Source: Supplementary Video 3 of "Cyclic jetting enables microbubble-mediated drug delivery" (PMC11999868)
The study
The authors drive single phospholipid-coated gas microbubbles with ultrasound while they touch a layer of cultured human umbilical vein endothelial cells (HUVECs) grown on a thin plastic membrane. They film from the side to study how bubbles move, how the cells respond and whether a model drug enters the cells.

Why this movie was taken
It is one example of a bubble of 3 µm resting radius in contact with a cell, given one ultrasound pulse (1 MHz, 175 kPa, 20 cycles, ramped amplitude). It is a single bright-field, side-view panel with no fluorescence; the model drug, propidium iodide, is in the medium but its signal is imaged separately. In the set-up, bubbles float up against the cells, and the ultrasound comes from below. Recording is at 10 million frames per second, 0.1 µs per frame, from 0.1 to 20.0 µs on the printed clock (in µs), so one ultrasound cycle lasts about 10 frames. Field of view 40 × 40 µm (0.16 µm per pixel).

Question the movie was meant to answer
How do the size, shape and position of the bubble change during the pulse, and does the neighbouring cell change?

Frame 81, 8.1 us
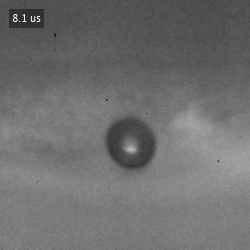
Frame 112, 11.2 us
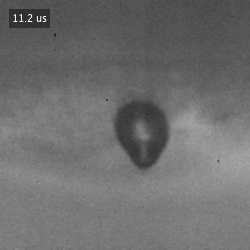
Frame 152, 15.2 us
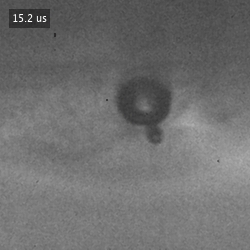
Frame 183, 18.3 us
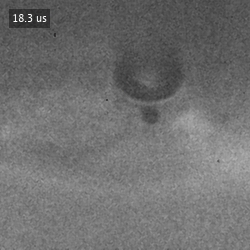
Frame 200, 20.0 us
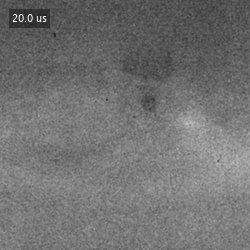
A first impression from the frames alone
The presumed cell edge stops following while the bubble continues forward, hinting at penetration instead of continued indentation. Seen: the sloping line is visible from about 13-14 µs and stays in nearly the same place to 20 µs, although the main gas moves several micrometres farther toward the plastic. It shows no clear once-per-cycle swing or recoil. Inference: if it is the HUVEC's edge, deformation of that edge was mostly complete by then, and later advance happened through or past the cell. A viscous cytoplasm and cortex that cannot relax in microseconds would hold the shape. The line could instead be a fold outside the bubble's plane.

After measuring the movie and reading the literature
Faint line stays still while bubble advances
In one movie a faint line left beside an ultrasound-driven bubble's track stays still while the bubble moves about 6 µm further towards the plastic, but this does not show that the bubble broke through the cell, and the authors mark it back near its start, with no tunnel, a minute later.

A microbubble pushed by ultrasound into an endothelial cell can dent it reversibly or pass through it. The first reader noticed a faint sloping line beside the bubble's track that stays still while the gas travels on, and read this as a hint of penetration. The tests that would settle it (a membrane dye, depth information, frames just after the pulse) cannot be run on this movie.

What is seen, in one event: the line is stronger than parallel decoys and joins a dark band near the authors' drawn cell outline. Over frames 148-200 its clearest part drifts -0.008 ± 0.064 px per cycle and its end does not lengthen. From frame 131 the main gas shifts about 6 µm towards the plastic and the trailing gas about 4 µm. The outer part is already faintly present around frames 98-121, so 13-14 µs is when the line is uncovered, not shown to be when it forms.

What does not follow is penetration. In 1 of 4 other movies, Video 2, an edge is also left behind; there the paper reports a tunnel, and here it reports none. The match is only partial, because Video 2's near edge creeps 1.2-1.8 px. In Extended Data Fig. 2, dye had entered the cell by 60 s, but a small bubble remnant lay near its starting place and no tunnel was marked. The text says the deformation recovered. Buoyancy would hold gas against the plastic, so a return suggests recoil (inference). The side of a dent may also stay put while its tip deepens (inference). Brief entry with later expulsion is not excluded.

Whether the line lies in the bubble's plane is undecided. Gas volume changes should push nearby material to and fro. In 24 model variants the line shows 0.03-0.23 of the predicted swing, and a full swing is always outside the interval, but the upper limit reaches 0.92. The same kind of model gives 0.43 to 2.10 on edges in Videos 1 and 2, so it is poorly calibrated. A fold at another depth, the first reader's own caveat, stays open.

A warning for reuse: in all five movies opened, the background pattern changes from about frame 51-54 to 80. The Methods describe two flash lamps operated in sequence, so a change of lamp is likely (inference). Subtracting a pre-pulse background would give false cell movement.

Conclusion: a real, modest observation in one event. The paper does not mention the line, but its account of reversible deformation covers the likely meaning.

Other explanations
1. The bubble broke the apical membrane and went on inside or past the cell (first reader), about 20%.
- For: edge left still while gas moves about 6 µm (8); propidium iodide entered, so the membrane was perforated somewhere (18); Video 2, a tunnel case, also leaves its edge behind (12).
- Against: no tunnel and a return near the start (13, 18); the paper attributes poration to jets, and to insufficient damage to internalise the bubble (13, 31-free reading of 33).
- Not excluded: brief entry with later expulsion.

2. Edge in the bubble's plane, held by a viscous cell, about 35% as the account of the stillness (compatible with either outcome).
- For: the authors model the cell as nearly viscous, beta 0.8 (33).
- Against: viscosity should not cancel displacement forced by the changing gas volume, and none is measured (26, 37).

3. Fold or border at another depth, about 45% as the account of the stillness.
- For: missing swing (26, 37).
- Against: it ends in the wake (12); the flow model gives inconsistent ratios on known edges, 0.43 to 2.10 (28).

4. Lighting change, drift, noise or compression, under 5% for the late line.
- For: a real background change at frames about 51-80 in 5 of 5 movies (25).
- Against: over before frame 131; stable after (11); ridge above decoys (8, 34).

5. Optical shadow of the gas, under 5%. It should travel with the bubble; the line does not drift (8, 11).

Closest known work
- Nearest: PMC11999868 (source, opened: 13, 21, 33). Same: this very movie, deep reversible deformation versus tunnel, and bubble return. Differs: no edge tracking; still line not mentioned. What is left as new: only the measurement that one line does not drift over frames 148-200 while the gas advances.
- PMC7605868 (opened, passages: 32). Same: single microbubbles driven at 1 MHz pass several µm beyond a gel boundary and almost always return, typically over 1-2 ms; the boundary is not precisely delineated because of its curvature in the vertical plane. Differs: hydrogel, 10 ms pulses, no cells.
- PMC13196540 (opened, passages: 36). Same: cell indentation and recovery beside a driven bubble. Differs: simulation of spherical solid cells.
- PMC5038340 (opening of abstract only: 24). Same: bubble-driven deformation of a viscoelastic layer. Differs: 17-20 kHz, hydrogel.
- PMC13139967 (opening of abstract only: 29, 35). Same: membrane perforation in endothelial monolayers. Differs: about pulse length and bioeffects.

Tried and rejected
- Comparing the cell before and during the pulse: rejected, background pattern changes at about frames 51-80 in 5 of 5 movies (25).
- Claiming Video 2 as an equal repeat: withdrawn, its near edge creeps 1.2-1.8 px (37).
- Claiming the missing swing proves another depth: weakened; intervals widen to 0.92 when the gas radius is cut by 15% and the wall image is dropped (37), and known edges give ratios of 0.43 to 2.10 (28).
- Swing test on the outer segment: fitted ratio was negative (-0.88, interval -1.76 to -0.13) and an injected full swing came back as 0.05-0.14, so it is unusable (26).
- Left dark band as steady reference: residual about 3 px, with apparent drift -0.91 ± 0.29 px per cycle over 148-200, which I treat as poor tracking of a broad band (8).
- Video 16 band: jumps of several pixels (27).
- Searches for microbubble internalisation, tunnels and cell 'poking' (29, 30, 31, 35) gave nothing closer; papers outside the open collection could not be searched.

